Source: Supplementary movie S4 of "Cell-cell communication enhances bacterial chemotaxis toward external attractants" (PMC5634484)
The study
The authors load motile E. coli into PDMS microchambers, pump medium with a chemoattractant through an adjoining main channel, and film how the population moves, varying attractant, strain and cell density.

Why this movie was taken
It is the heavily loaded case. Wild-type RP437 cells constitutively express YFP (white on black). The chamber, about 1 mm x 1 mm and 10 µm deep with 50 µm square micropillars, was pre-filled with M9-G medium plus 10 µM aspartate. Loading was prolonged to more than 5,000 cells (usually 2,000-3,000), then M9-G with 200 µM aspartate was pumped through the main channel at 5 µL/min. A single 5 µm-wide inlet joins chamber and channel; the 'nook' is the corner farthest from it. Orientation is not stated; the cell-filled strip along the bottom of the first frame is probably the main channel, putting the inlet lower right and the nook upper left. Single fluorescence view, room temperature, 2 frames/min; printed clock (h:min:s) 00:00:00 to 01:41:00. No scale bar.

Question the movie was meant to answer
How are the cells distributed in a densely loaded chamber over time while aspartate is supplied from the main channel?

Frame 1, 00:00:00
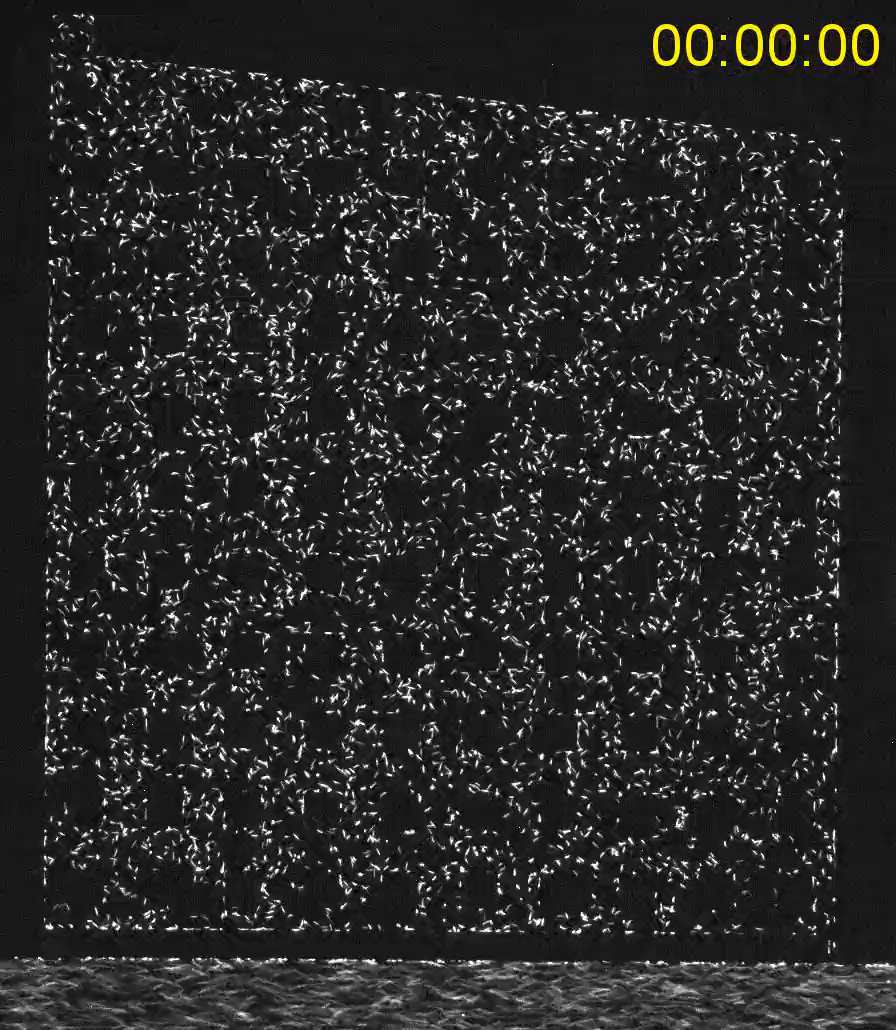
The system is a confined population of motile E. coli, whose constitutive YFP reports where cells are, not what they are sensing. Each cell swims by run and tumble. From other work, aspartate binding to the Tar receptor inhibits the kinase CheA, lowering CheY-P so the flagellar motors tumble less; CheR and CheB then reset receptor methylation, so cells respond to changes over time and can climb a gradient. They also consume aspartate, and more than 5,000 cells in roughly 10 nL is about 5 × 10^8 per mL, enough to reshape the gradient and perhaps deplete oxygen. The experiment asks whether such a crowd gathers at the aspartate source or is distributed otherwise, as 200 µM aspartate enters by diffusion through one narrow inlet into a chamber holding 10 µM.

At time zero the population shows no clear chemotactic bias: cells occupy the lanes between the cell-free pillars at similar density from the probable inlet to the nook. They lie in many orientations, though many align along walls, where swimmers typically linger. A few cells sit in the presumed inlet at the lower right corner. The main channel is still crowded with blurred cells, so the loading suspension has probably not yet been washed out.

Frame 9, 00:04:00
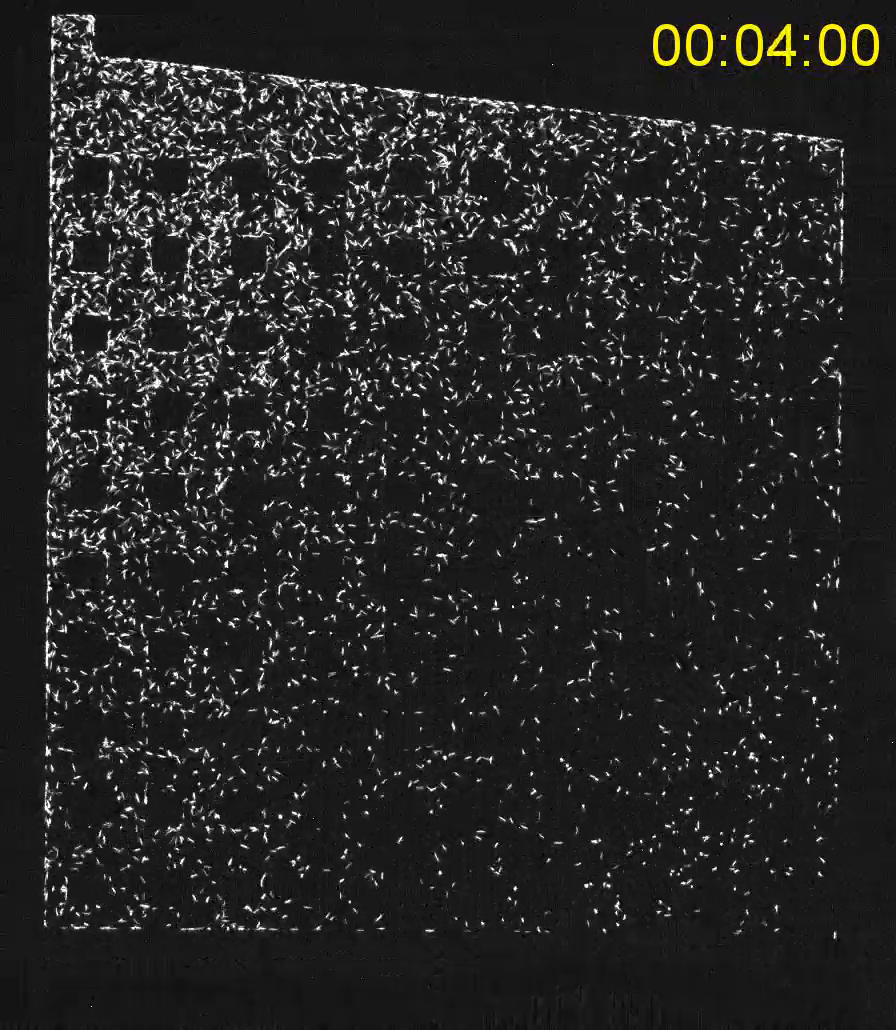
The population is migrating directionally away from the presumed inlet and into the nook. This is surprising if aspartate entry alone sets the bias, since wild-type cells should climb toward it. Flow flushed the loading suspension from the strip beside the chamber within 30 s, supporting its identity as the main channel. Cells then thinned out first near the inlet, and by about 1.5-2 min gathered along the far wall and the side wall that meet at the nook. The sparse zone reached roughly 700 µm from the inlet by 4 min, when nook density was about 2.5 times its starting value and its alcove was filling.

Random swimming would keep an even population even, so a biased walk is likely. In the paper's companion movie of a less crowded wild-type chamber in an aspartate gradient, cells instead crowd the inlet within a few minutes, which makes inflow or a repellent in the medium poor explanations. The crowd itself probably supplies the cue: a secreted attractant would be flushed away at the inlet and build up at the nook, although leftover aspartate depleted near the inlet by prolonged loading could also point inward. Scattered cells remain near the inlet, so the bias is not absolute. The movie cannot show which signal Tar or other receptors sense.

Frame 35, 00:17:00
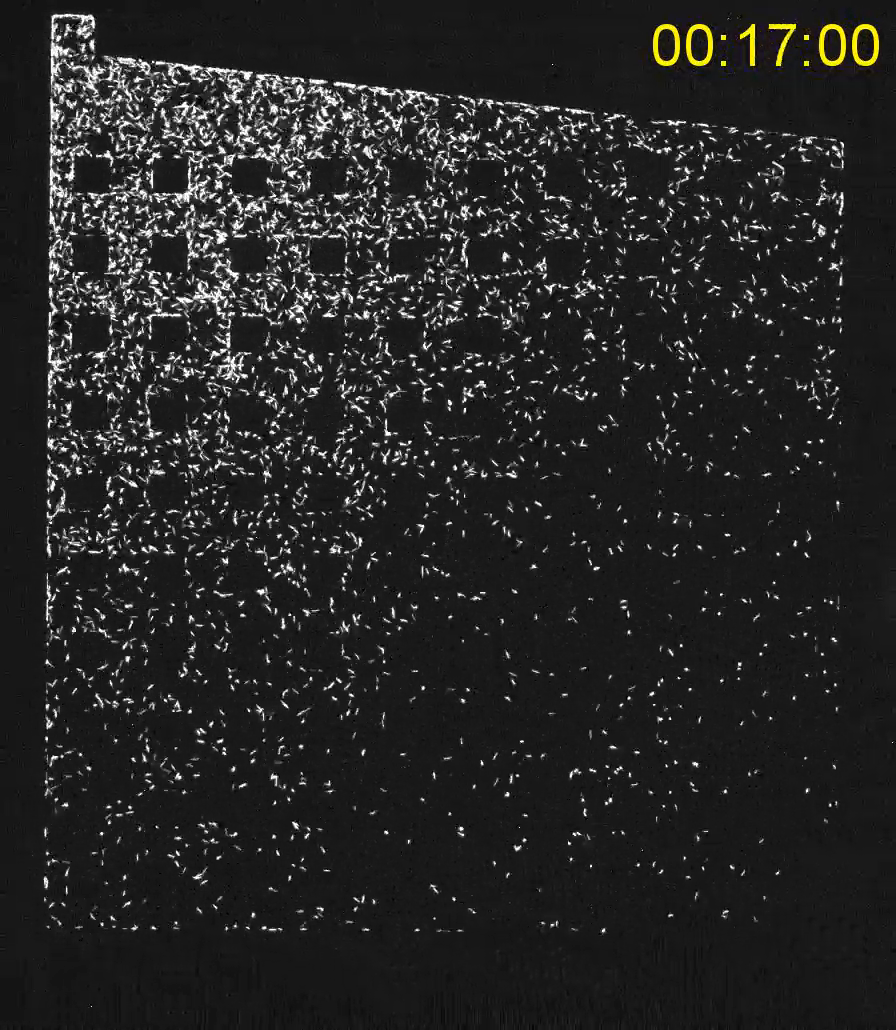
The population is now holding a steep density gradient toward the nook, not merely passing through it. Crowding in the lanes nearest the nook rises until about 8-10 min and then roughly levels off, easing slightly as lanes along the far wall fill, while the inlet side thins further, leaving only scattered cells. Cells remain dispersed between the pillars, and the nook's small alcove, fullest at about 8 min, has partly emptied again by 17 min, so this is probably a dynamic balance in which biased drift inward offsets random spreading rather than cells sticking in place.

That persistence argues against a gradient left over from loading. With typical diffusivities, aspartate would even out across 1 mm within several minutes, and an unbiased crowd would relax on a similar timescale. Something must keep renewing the cue. Cells crowded in the nook should consume aspartate there, which works against the gathering, so an attractant they secrete themselves, and which escapes through the inlet, is the better candidate. In simulations, bacteria that secrete an attractant in a closed box are predicted to accumulate at a corner (PMC3789734). YFP cannot show the attractant, nor strictly exclude a repellent entering from the channel.

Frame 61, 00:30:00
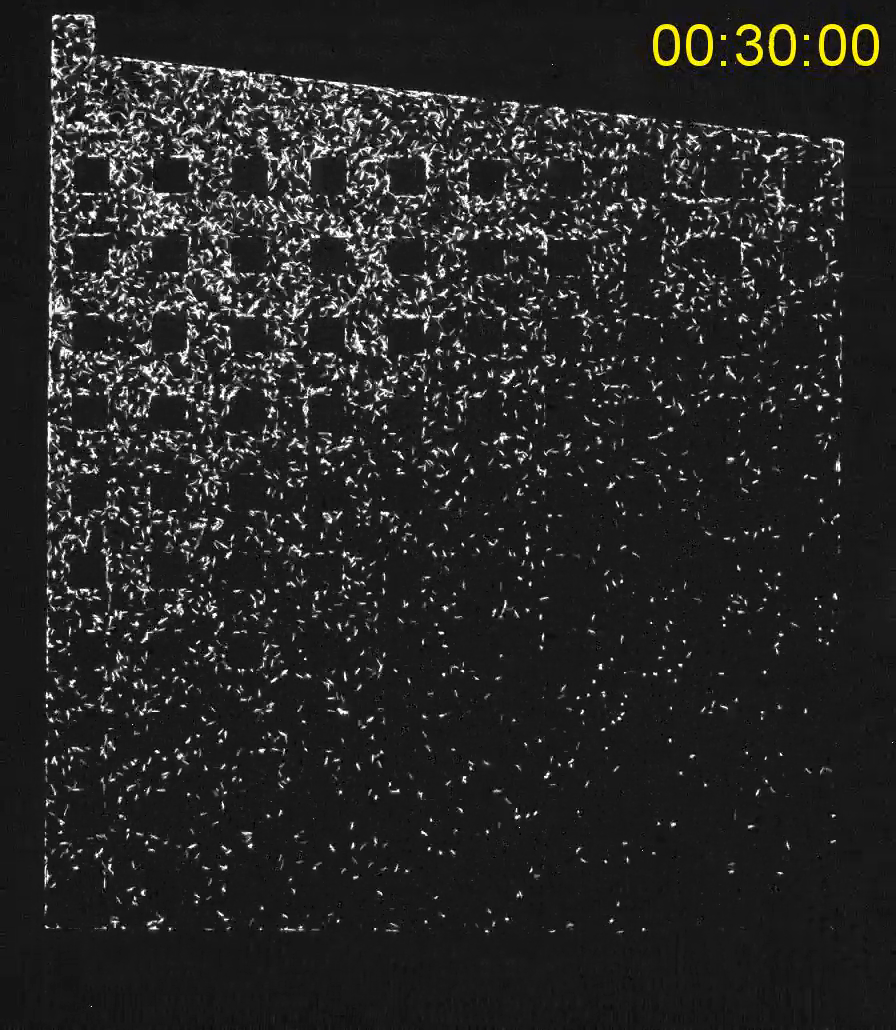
The population is sustaining its bias away from the presumed inlet, but the nook corner has begun to loosen. Lanes nearest the nook have lost about a fifth of their cell coverage since 17 min, while lanes along the far wall and the nook-side wall hold more. The inlet side keeps only scattered cells.

Cells still lie in many orientations, and tight clumps beside pillars are gone by the next half-minute frames, so this is an exchanging population rather than attachment. Unbiased swimmers would probably even out in this time, so the signalling pathway is presumably still reading a renewed gradient. The broadening could mean that gradient is flattening near the nook, as it would if a secreted attractant built up there, or that crowded cells are depleting nutrients; growth could add some cells, but cannot explain the pattern. Oxygen-seeking alone fits poorly, since respiration should deplete oxygen most where cells are densest. The movie does not identify the cue.

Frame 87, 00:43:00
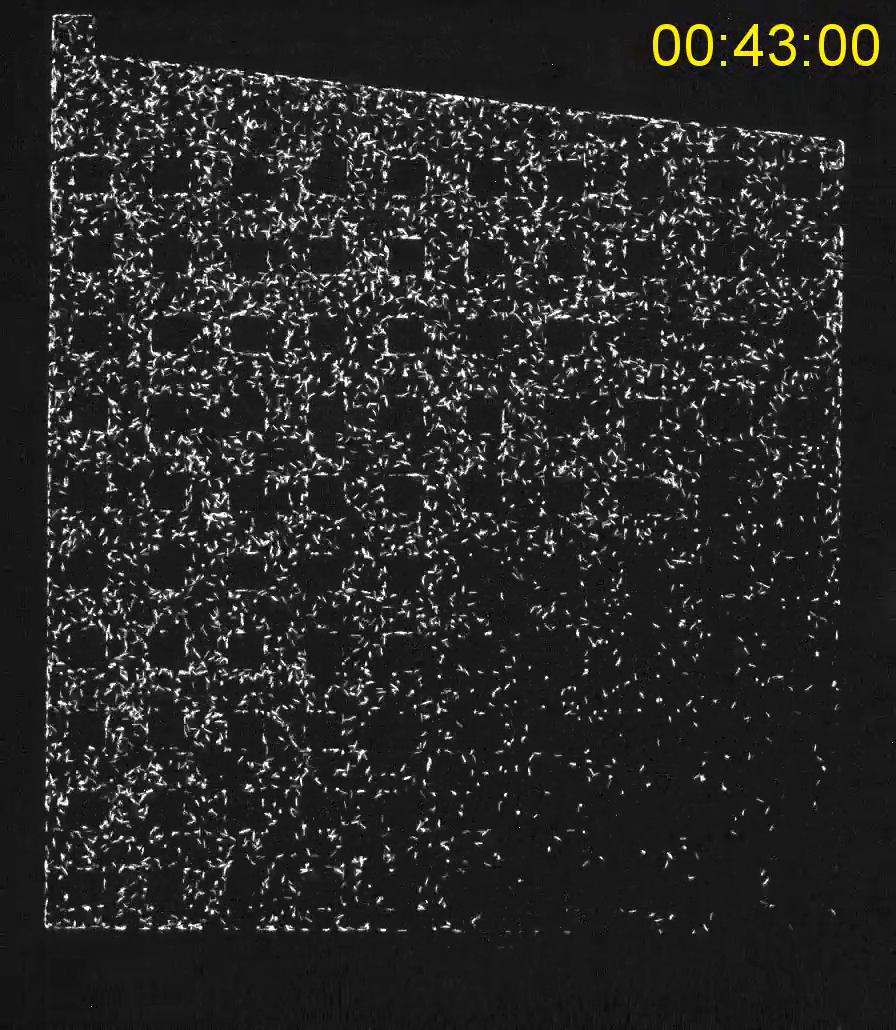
The population is now releasing its crowd from the nook and re-expanding toward the presumed inlet, though it has not reached it. Lanes near the nook keep thinning, from roughly 29% cell coverage at 30 min to 18% at 43 min, while mid-chamber lanes and then the channel-side corner away from the inlet fill. By 43 min density is fairly even over the nook-side half of the chamber, and a zone fanning out about 500 µm around the inlet stays sparse. Because the nook loses cells as other lanes gain them, redistribution explains this better than growth.

The inward bias is therefore weakening or its reach is shrinking. Free random swimmers would probably relax within several minutes, so this slower spread suggests a cue fading gradually. Release does not rule out a secreted attractant. In autoaggregating E. coli, cells drawn together by secreted autoinducer 2 disperse again after about two hours, apparently because it builds up until its gradients can no longer be sensed (PMC5056481). Similar saturation could loosen this crowd, or the cells may have exhausted nutrients in the nook and begun climbing incoming aspartate; the still-sparse inlet shows that any such attraction does not yet dominate there.

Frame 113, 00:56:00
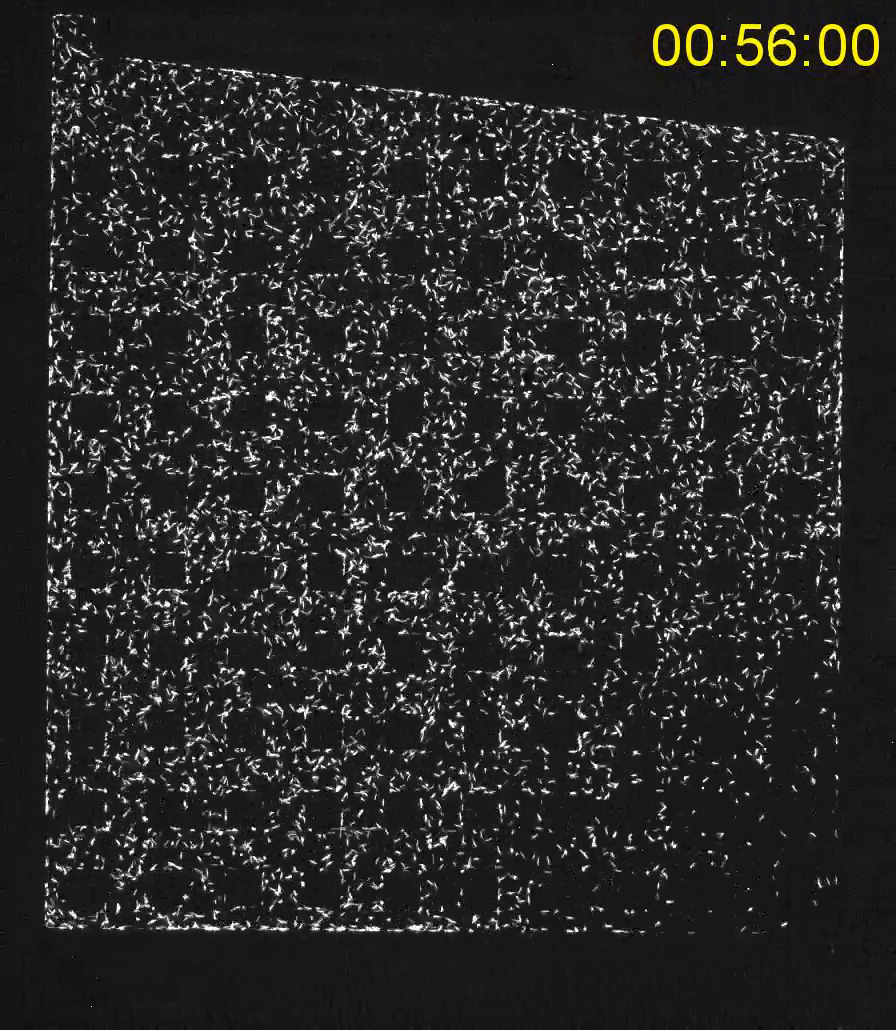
The population is reclaiming most of the chamber, and its zone of avoidance is shrinking onto the presumed inlet. Cells fill the lanes steadily from the sides and mid-chamber inward; at 43 min they were sparse within about 500 µm of the inlet, but by 56 min only the last three or so lanes around that corner remain thin. The nook has kept losing cells over the same period, so this is still mainly redistribution, although a modest rise in total cell coverage suggests some growth as well.

The edge of the sparse zone retreats by roughly 15 µm per minute, judging from the chamber width, whereas single *E. coli* typically swim that far in about a second. Swimming speed is therefore unlikely to set the pace; more likely the inward cue is slowly fading, or is being outweighed by aspartate at the inlet. Simple relaxation toward evenness would also look like this so far: nook lanes relative to mid-chamber hold about the share they held at time zero, so the cells do not yet favour the inlet side. Continued nook depletion, with accumulation at the inlet, would show that they do; cells have not gathered there yet.

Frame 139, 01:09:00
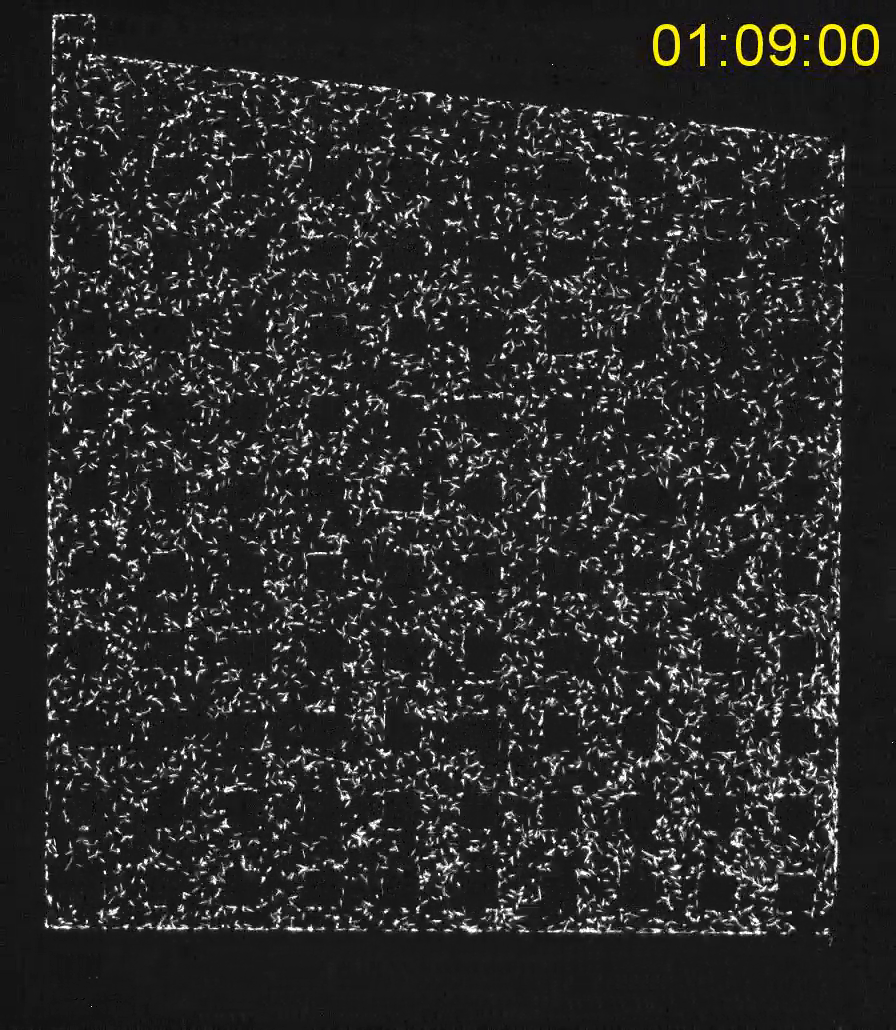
The population has lost its avoidance of the presumed inlet and is now beginning to favour that side. The sparse zone, which had been closing slowly, closed at about 40 µm per minute from 56 to 60 min. Cells did not stop at evenness: at 61-62.5 min the lanes about 150-450 µm from the inlet were roughly half again as dense as those near the nook, although the last lane beside the inlet was still thin. That excess relaxed to near evenness by 64-65 min. Random spreading would not overshoot, so a bias toward the inlet had probably begun to compete with, and briefly outweigh, the fading inward one.

The bias then returns closer to its source: by 69 min cells crowd the lanes and side wall next to the inlet, a few reach its mouth, and the far lanes look somewhat thinner. Probably cell consumption has lowered aspartate inside the chamber, leaving the supplied inlet as the richest point, which Tar signalling could track; oxygen or other nutrients arriving there would draw cells similarly. Cell coverage at near evenness is about a third above that at time zero, so growth has probably enlarged the population of consumers. The excess at the inlet is modest and recent, so whether it grows is the test.

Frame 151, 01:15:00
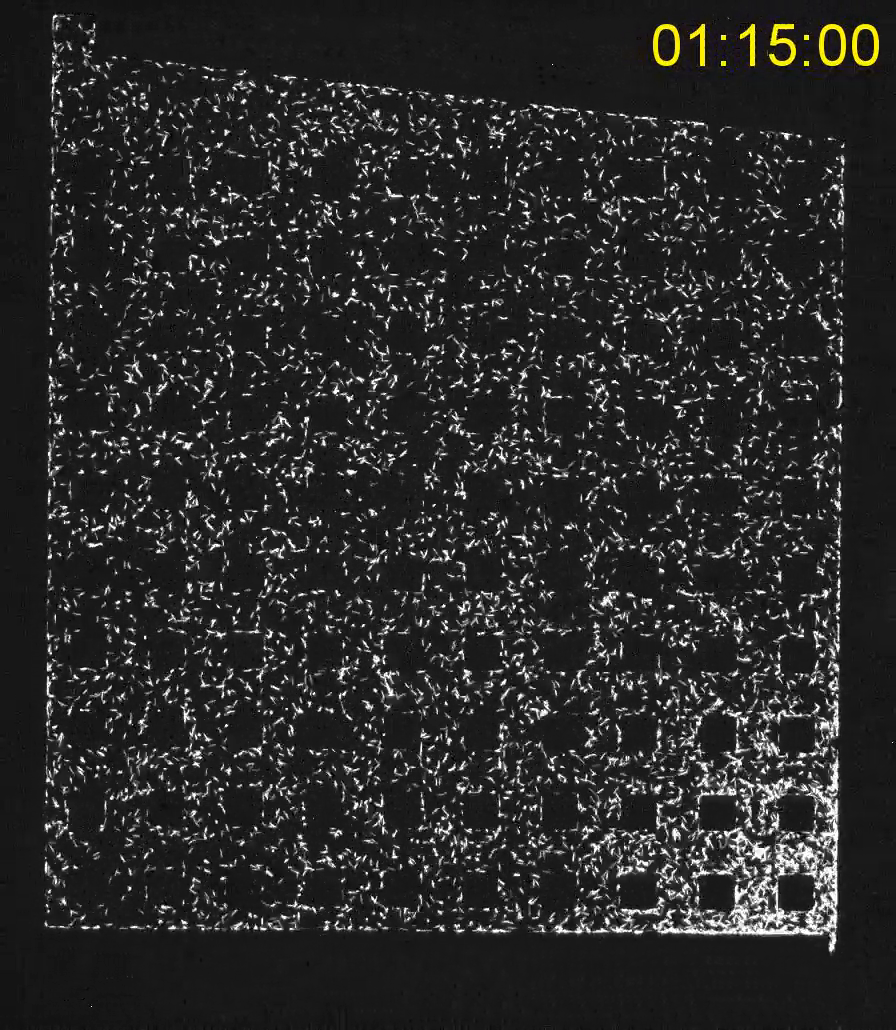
The population has reversed its bias and is now climbing toward the presumed inlet, which meets the test I set: the excess there grows instead of settling at evenness. Cells build up along the walls beside the inlet by 70–71 min, then pack the last two or three lanes. By 75 min they fill the inlet mouth itself, while the far lanes and nook thin. Six minutes is too short for growth to explain this, so cells are being recruited from the rest of the chamber.

If the pumped medium has not changed, the reversal must come from the cells or the chamber. Probably consumption has lowered background aspartate, making Tar more responsive to the same supply; cells crowding the inlet would then consume incoming aspartate and keep the gradient steep and local. Oxygen is a weaker candidate because PDMS lets it in through the walls, although other nutrients remain possible. A steady incoming repellent cannot explain both phases unless it is now outweighed.

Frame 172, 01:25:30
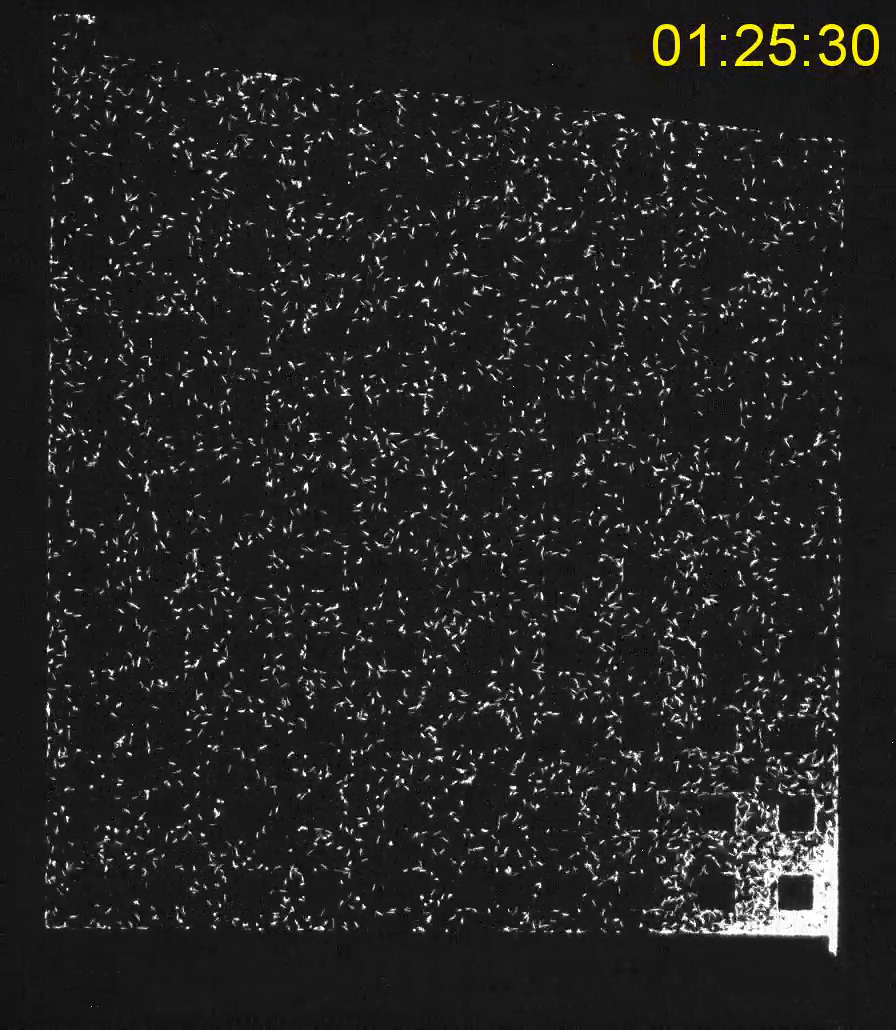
The population is now collapsing into a compact crowd at the presumed inlet, while the rest of the chamber empties. At 75 min cells crowded around roughly the last three rows of pillars; the halo draws in through 80 min, and by 85.5 min a nearly solid mass wraps the last pillar and fills the inlet mouth. Lanes two or three pillars away have lost half of their cells since 75 min, and the lanes from mid-chamber to nook nearly as many.

This tightening fits consumption: as cells gather, they probably take up the incoming aspartate closer to its source, so the gradient becomes steeper and shorter. Beyond the halo, the remaining cells are sparse but fairly even from mid-chamber to nook, suggesting little directional cue reaches them. They probably wander until they enter the steep zone and are retained. A secreted attractant could help hold the crowd, but would not by itself explain its position at the inlet. Retention may not be complete: the solid part of the crowd stops growing at about 82 min and then begins to shrink although cells still leave the lanes, so some probably escape into the channel flow. The crowd is too bright to count, so I cannot tell how many.

